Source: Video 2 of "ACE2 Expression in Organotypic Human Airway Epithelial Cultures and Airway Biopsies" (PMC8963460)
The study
The authors compare human airway epithelial models (cell lines, air-liquid interface cultures and airway organoids) with freshly isolated bronchial epithelial cells and airway biopsies, to find a suitable model for SARS-CoV-2 work.

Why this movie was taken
Native bronchial epithelial cells (not previously cultured, collected by brushing at bronchoscopy) were embedded in Matrigel to assess whether ciliated and secretory cell types persist in vitro. This recording was made 14 days after embedding. The donor and disease status (cystic fibrosis or not) are not stated for this movie. Single-panel, label-free bright-field view; no fluorescent marker. The methods describe an Olympus IX53 microscope with a high-speed camera (100 frames/s). The printed clock runs from 0.00 to 4.43 s, about 0.03 s between movie frames. Scale bar 20 µm.

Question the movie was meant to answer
After 14 days in Matrigel, is any ciliary activity visible in these cells, and if so, where?

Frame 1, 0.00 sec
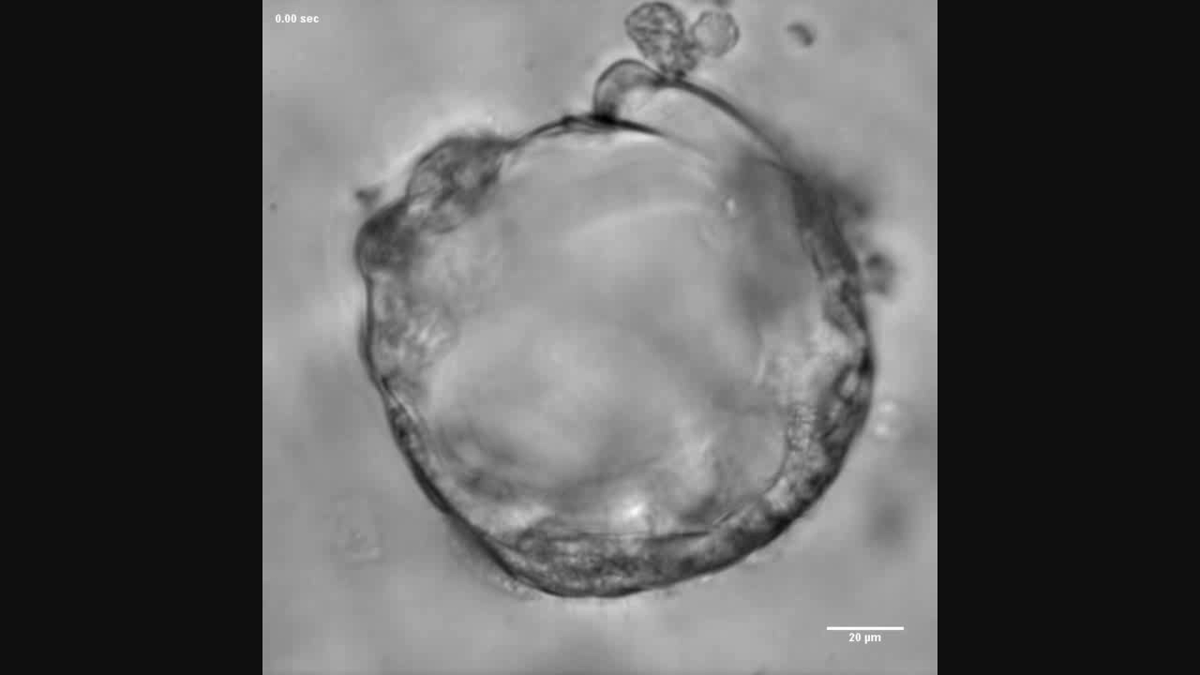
The brushed bronchial cells have formed a closed epithelial cyst, about 130 µm across, after 14 days in Matrigel. Its wall encloses a lumen that is probably filled with fluid. The wall is uneven: granular, roughly 15 µm thick cells line one side, while the opposite side is stretched to a thin sheet. Rounded cells cling to the outside there, perhaps shed or never incorporated.

In the bronchus, multiciliated cells carry hundreds of motile cilia on their apical face. Dynein motors slide the axonemal microtubules to bend each cilium, typically around 10 times a second in other airway preparations, and this drives the mucus released by secretory cells. Which way cilia should face here is open. Airway organoids grown in Matrigel usually enclose their apical side (PMC10762242), whereas uncultured brushed nasal sheets, left free of gel, close into spheroids with the ciliated side outward (PMC5364668). This cyst began as brushed cells put into gel, so either polarity is possible and no marker shows it.

The movie asks whether the ciliary machinery still works. At this moment the thick cells present a sharp inner border to the lumen, with a few fine, slanted lines at one end of it that could be cilia or merely membrane edges. One still frame cannot separate these; rapid, repeated motion confined to one face of the cells would.

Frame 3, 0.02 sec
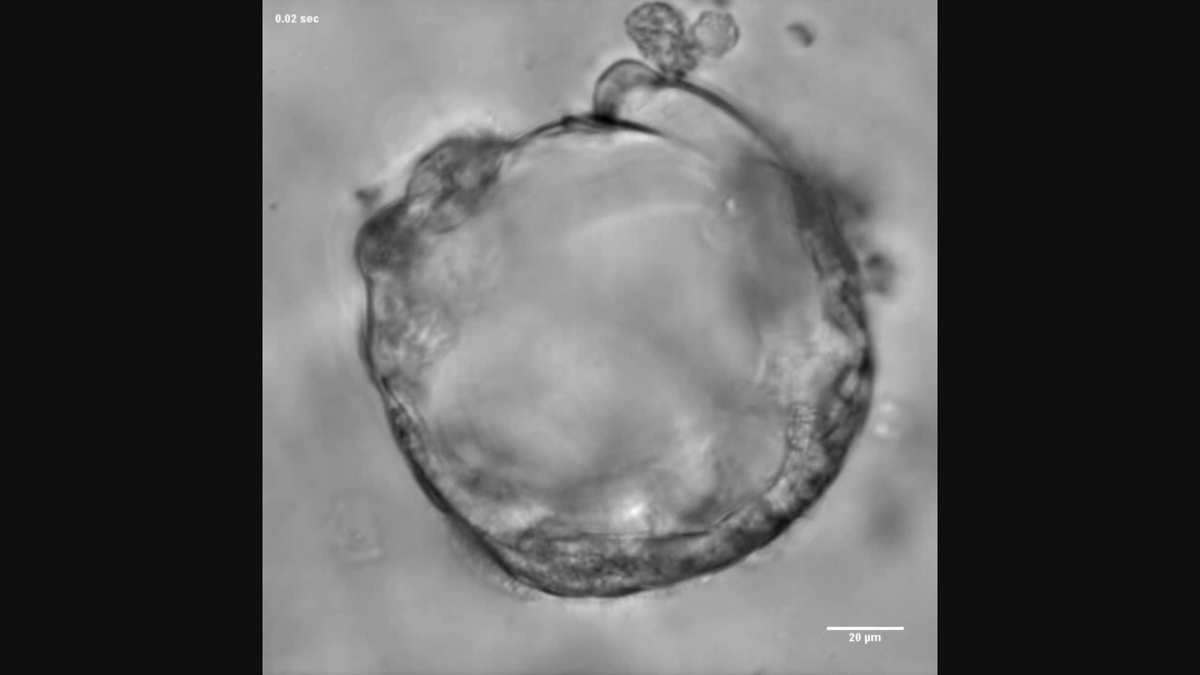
The thickest cells already show change along their outer, gel-facing surface within these 0.02 s, while the rest of the cyst holds still. Just outside them, contrast shifts about four to five times more than in the gel farther out. Along their luminal border, the thin line and the fine slanted lines at its end stay in place, with changes no larger than background flicker.

So short an interval can suggest beating but not prove it. At the roughly 10 beats per second typical of other airway preparations, 0.02 s covers only about a fifth of a cycle, so a cilium about 6–7 µm long would move through only part of its stroke. The change sits where cilia would be if these cells turned their apical face toward the gel, but a single small shift could also be matrix fibres or debris. The unchanged wall shows that the cyst is not drifting or contracting on this timescale, so any repeated motion at one face would point to beating cilia rather than movement of the whole cyst.

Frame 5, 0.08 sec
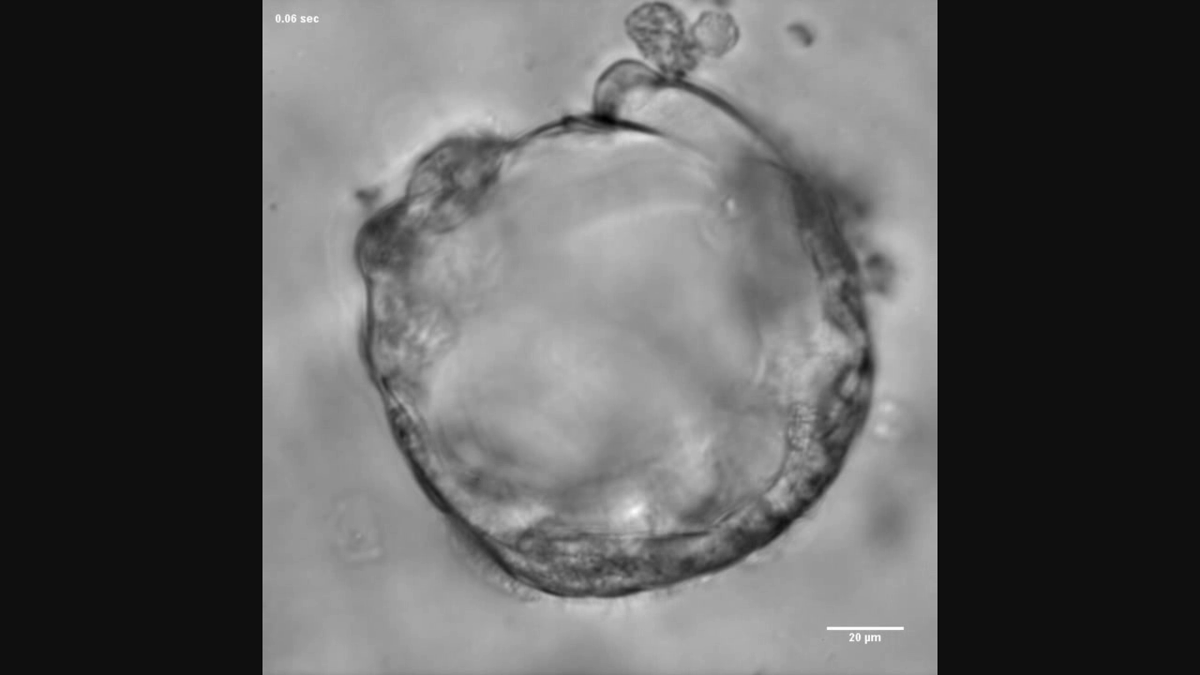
The thick-walled cells probably carry cilia on their outer, matrix-facing side. Just outside their outline lies a faint fringe of short, hair-like streaks, and between 0.02 and the printed 0.06 s its contrast changes about ten times more than the gel farther out, while the wall beside it holds still. The change is largest beneath the thickest cells and smaller where the wall begins to thin. The luminal border and its slanted lines show only background-level changes.

The motion is therefore real and local, not flicker, but one change of posture is not yet a beat. About 0.04 s would cover less than half a beat at 10 per second, enough for a cilium to bend without completing a cycle. Cells could face outward if brushed sheets closed up with their original apical side outside, as nasal brushings do in suspension (PMC5364668). Matrix fibres or debris nudged by local fluid remain an alternative until the motion repeats.

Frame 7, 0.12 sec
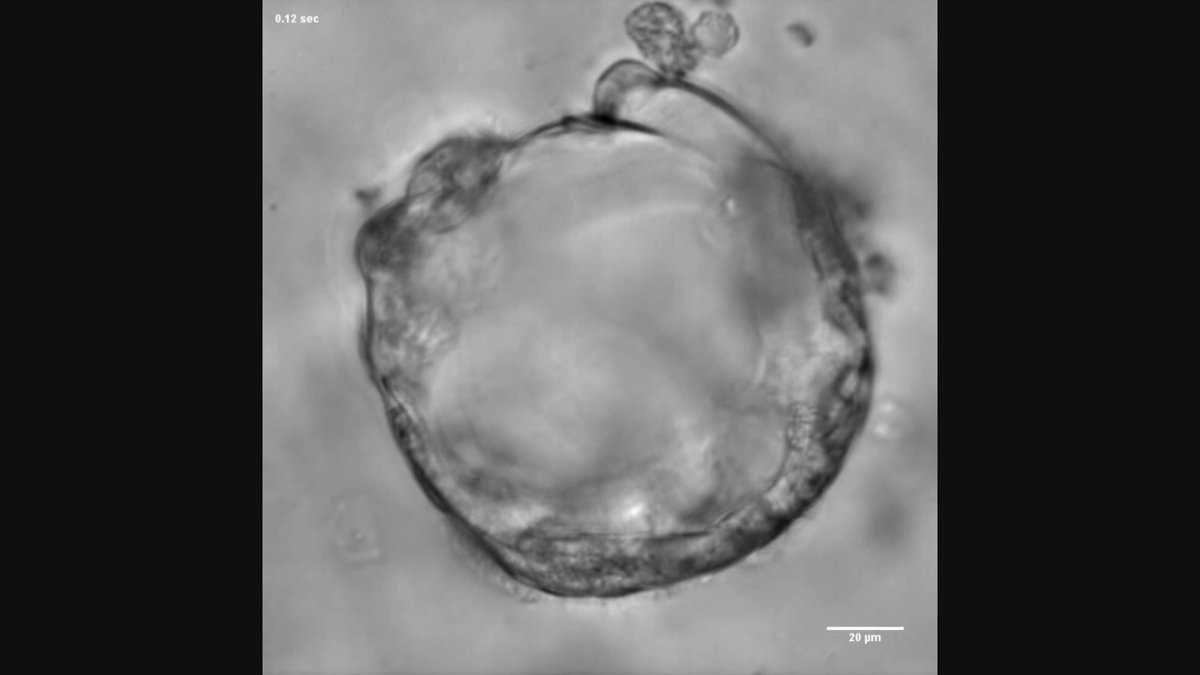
The fringe outside the thick-walled cells changes again, so it remains the best candidate for working cilia. Between the printed 0.06 and 0.12 s, its short streaks shift in position and contrast while the adjacent cell outline stays fixed, as expected if something flexible moves on an anchored cell. The shift beneath the thickest cells is more than ten times that of the gel beyond, and the stretch where the wall begins to thin now joins in clearly. The luminal line and the slanted lines beside it show no clear stroke.

No streak can be followed through a bend and return in so few frames, so a beat rate is not yet readable. At about 0.03 s between frames, a 10-per-second beat would be sampled only about three times per cycle, so a cilium would appear in scattered postures, without a smooth sweep. Matrix fibres pushed by local fluid movement could still contribute.

If the streaks are motile cilia, the gel-facing side of these cells is apical, and they are turned outward.

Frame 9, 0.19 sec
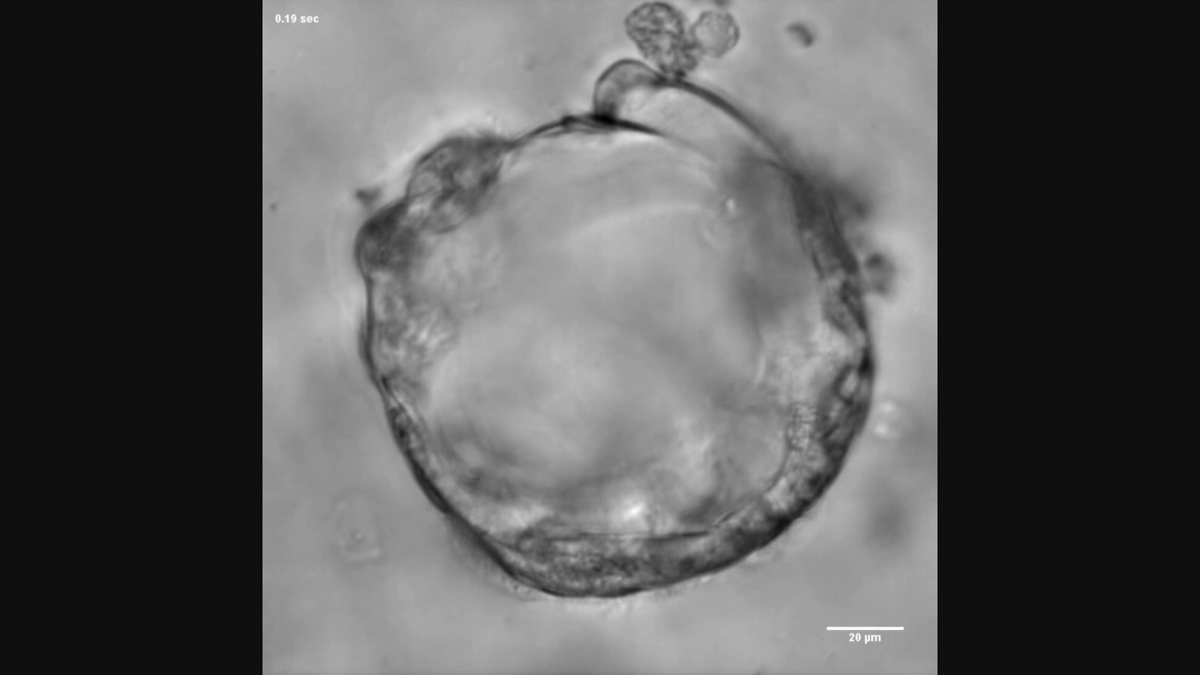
The outward-facing cilia interpretation gains support, because the fringe outside the thick-walled cells changes again in the same place. Between 0.12 and 0.19 s its short streaks rearrange, most strongly beneath the thickest cells and less where the wall begins to thin, while the cell outline beside them stays fixed. The moving fringe reaches about 4–6 µm from the cells, close to the roughly 7 µm length measured for human airway cilia (PMC2790614), as expected for cilia seen partly bent.

A small angular object in the nearby gel holds still, which argues against drift of the matrix as a whole, though not against very local fluid movement. If these are cilia, they probably have a thin fluid-filled gap in which to bend, since stiff Matrigel pressed against the cells would hinder their stroke.

The luminal line and slanted lines again show no stroke, so they look more like membrane edges. The outer change is well above background, but 0.19 s is too short to read a beat frequency.

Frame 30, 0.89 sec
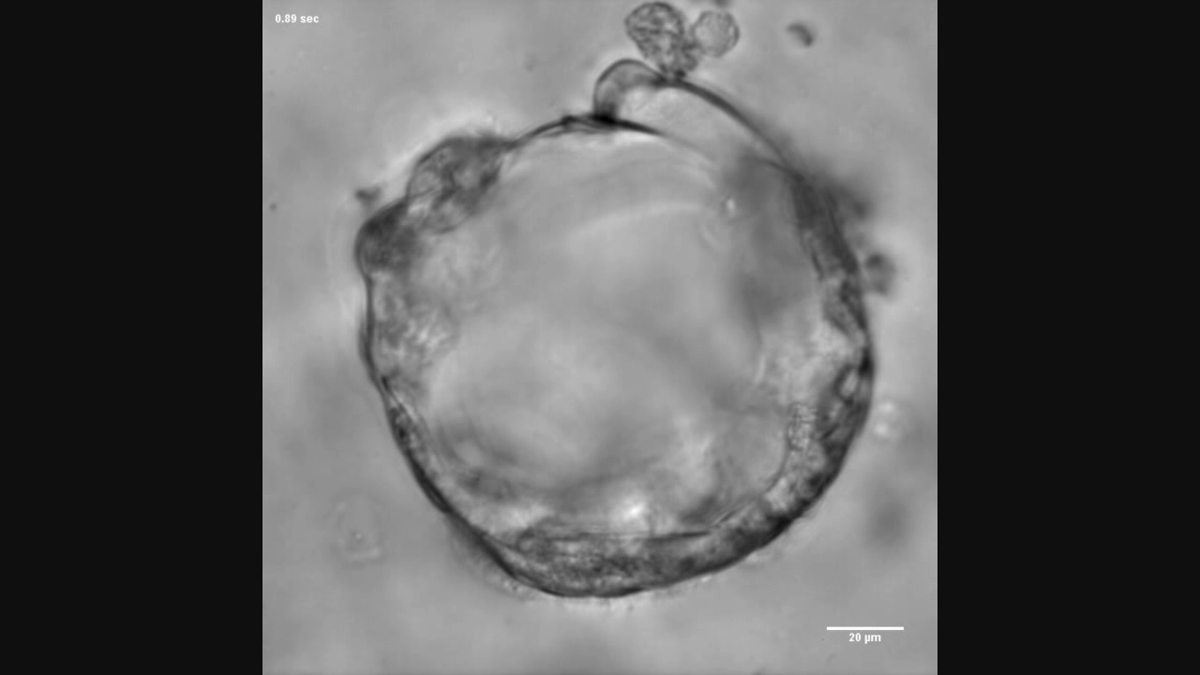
The thick-walled cells beat rhythmically on their outer face, the first clear sign in this movie of working cilia. Over the 0.7 s up to 0.89 s, the fringe beneath the thickest cells changes back and forth roughly 7–8 times a second, within the usual range for airway cilia. Where the wall begins to thin, a second stretch moves more slowly, about 3 times a second, and its dark edge swings out and back. The streaks stay rooted along the same wall, and the cell outline and the angular object in the gel keep their places.

A repeated, anchored rhythm fits cilia powered by dynein far better than a single shift of matrix fibres or debris, although fibres or mucus shaken by cilia could be carried along in the slower stretch. Two rates side by side suggest that different cells drive them. At about 0.03 s per frame the faster beat is caught only about four times a cycle, so its stroke shape is not resolved.

The lumen shows no comparable motion: the short dark strand beside the bright patch on the thick cells' inner border does not move above background. The cyst's unchanged size and shape show no visible contraction.

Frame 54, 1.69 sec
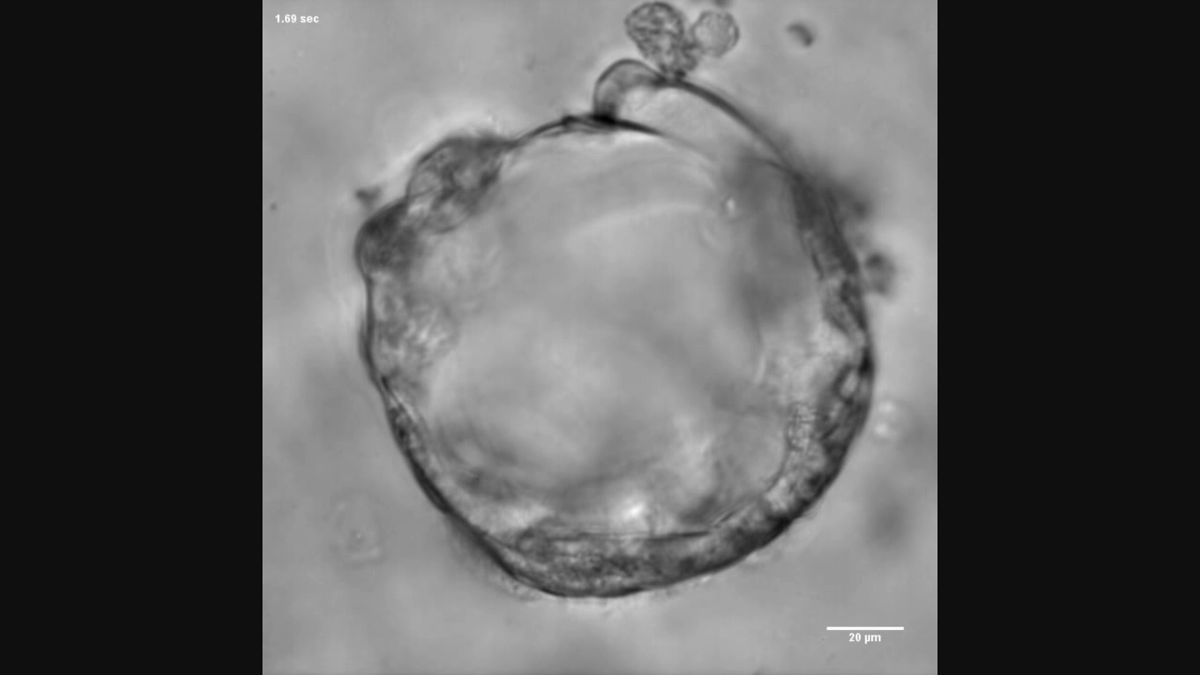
The outer cilia keep beating at the same two rates through 1.69 s, while the luminal face stays quiet. Beneath the thickest cells the fringe continues at about 7–8 cycles a second, and where the wall begins to thin the slower motion repeats about every 0.33 s. Such steady rhythm in place needs a continuing ATP supply to dynein in those cells.

Beside the bright patch on the thick cells' inner border, the short dark strand keeps its contrast and position, varying no more than the still gel does. It is therefore more likely a fold or an out-of-focus membrane than a beating tuft or mucus being tugged. No particle drifts in the lumen to reveal a flow there either. Cilia lying out of this focal plane could still beat inward, but this section gives no evidence for them.

The fringe on the outer face is no less active than at 0.89 s; how distinct a streak looks depends on where in its stroke the frame catches it.

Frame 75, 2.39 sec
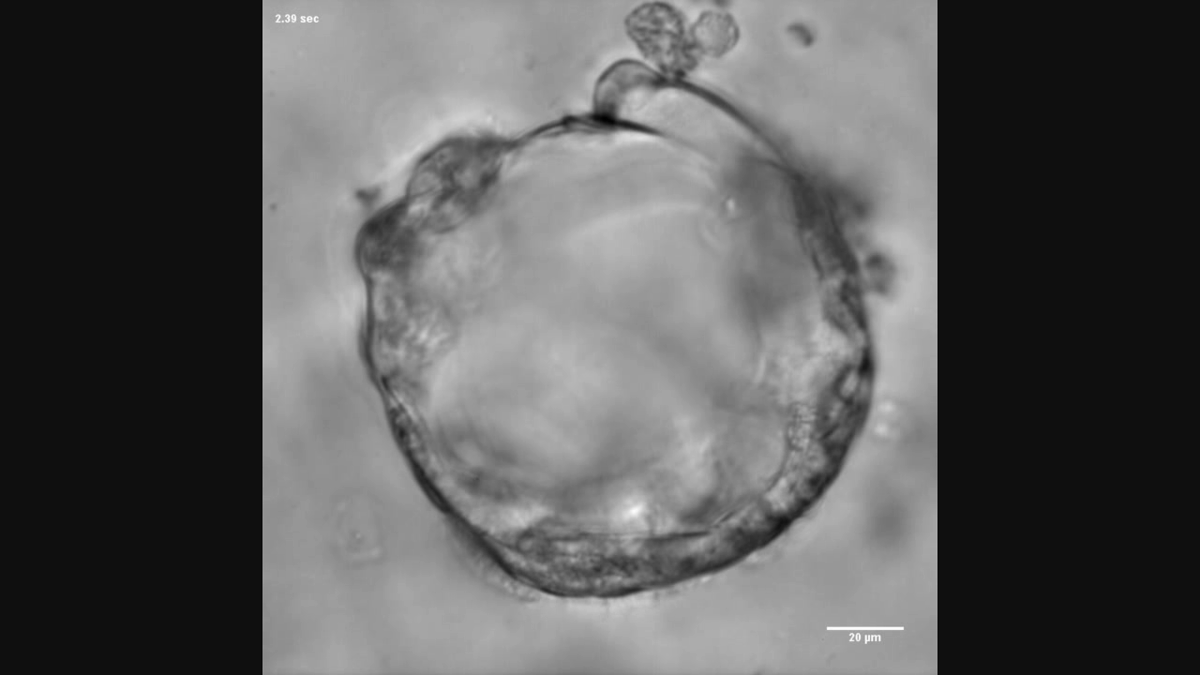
The cells hold the state they had at 1.69 s, and the outward-facing cilia continue without pause to 2.39 s. Between the fast stretch beneath the thickest cells and the slow one where the wall begins to thin, a short piece of fringe moves at an intermediate rate, about 4–5 cycles a second. Neighbouring stretches thus keep their own rhythms. This argues for several ciliated cells that are not fully synchronized, as one fluid movement shaking everything would impose a single rate.

The adjacent cell edge stays equally sharp and fixed, so refocusing or shaking of the whole cyst is not the cause. Fine matrix fibres or mucus caught among the cilia may move with them, particularly in the slower stretch.

On the luminal side, the strand beside the bright patch again shows no motion above background. The visible activity therefore lies on one face, the outer one, which would be the apical face of these cells if the moving structures are cilia.

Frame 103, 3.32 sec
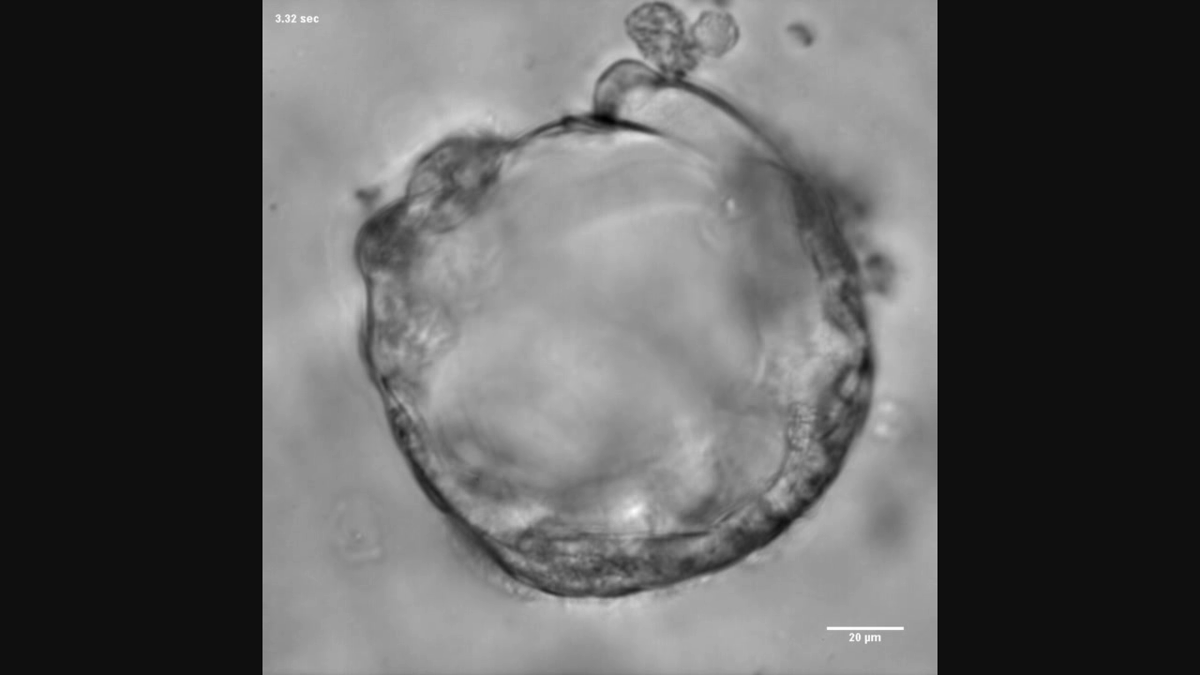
The cyst is in the same state at 3.32 s as at 2.39 s, and its thick-walled cells still carry active cilia on the outer face. The fringe keeps its position, reach and rhythms. Where the wall begins to thin, the dark edge of the moving tuft swings about 1 µm toward and away from the cells roughly three times a second, and the stretch beneath the thickest cells keeps its faster beat. Individual frames make the streaks look stronger or weaker, but this reflects the moment sampled in a beat, not cilia starting or stopping.

Persistence in one place is also informative: swimming bacteria or loose debris would probably have moved away in 3 s, and fibres of the matrix have no motor of their own to sustain a rhythm. On the luminal border, the strand beside the bright patch stays still. The rounded cells outside the cyst, on its far side, also stay put, so the beating produces no visible transport there.

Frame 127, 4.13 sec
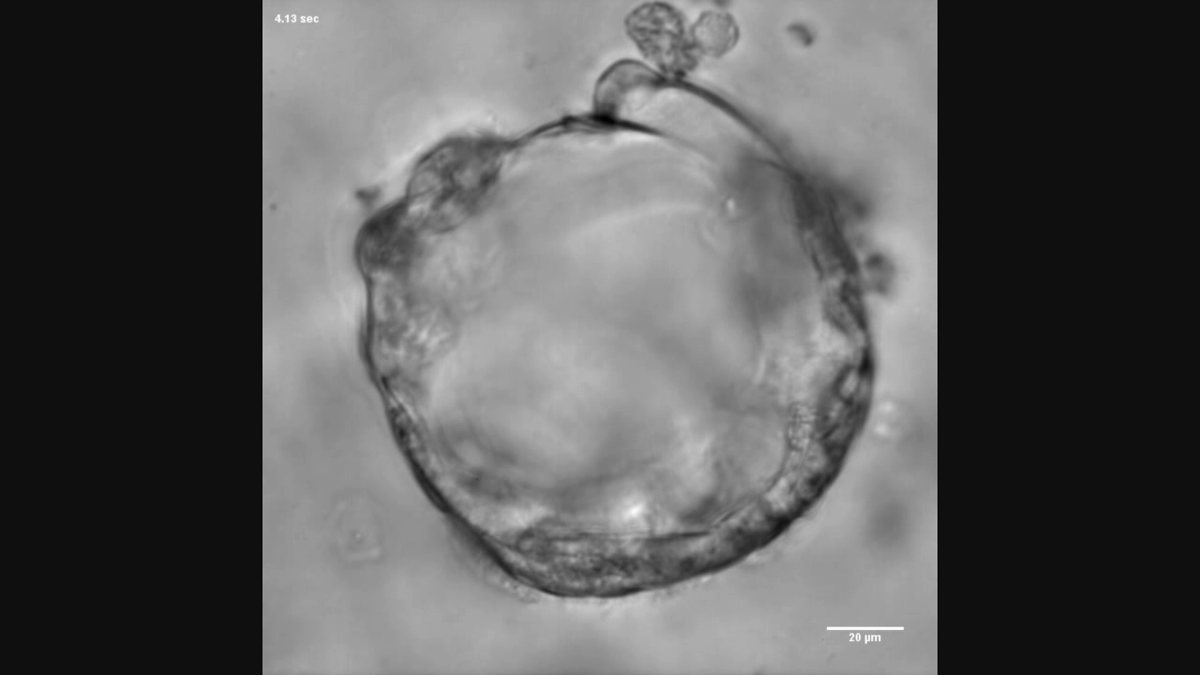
The cyst stays in the same state at 4.13 s, with no sign that its ciliary activity is increasing or running down. The outer fringe still beats about 7–8 times a second beneath the thickest cells and about 3 times a second where the wall begins to thin. Weaker motion, near 4 cycles a second, continues a little way up the neighbouring thinner flank. Altogether the active stretch spans roughly 70 µm of the outer surface, about a sixth of the way around the cyst. The strand at the luminal border stays still.

Some cells have therefore kept intact axonemes and the ATP to power them through 14 days in Matrigel, or have built them during that time. The movie cannot tell whether the original ciliated cells survived or basal cells made new ones. The stretched sheet on the opposite side shows no motion above background, so activity in this focal plane is patchy.

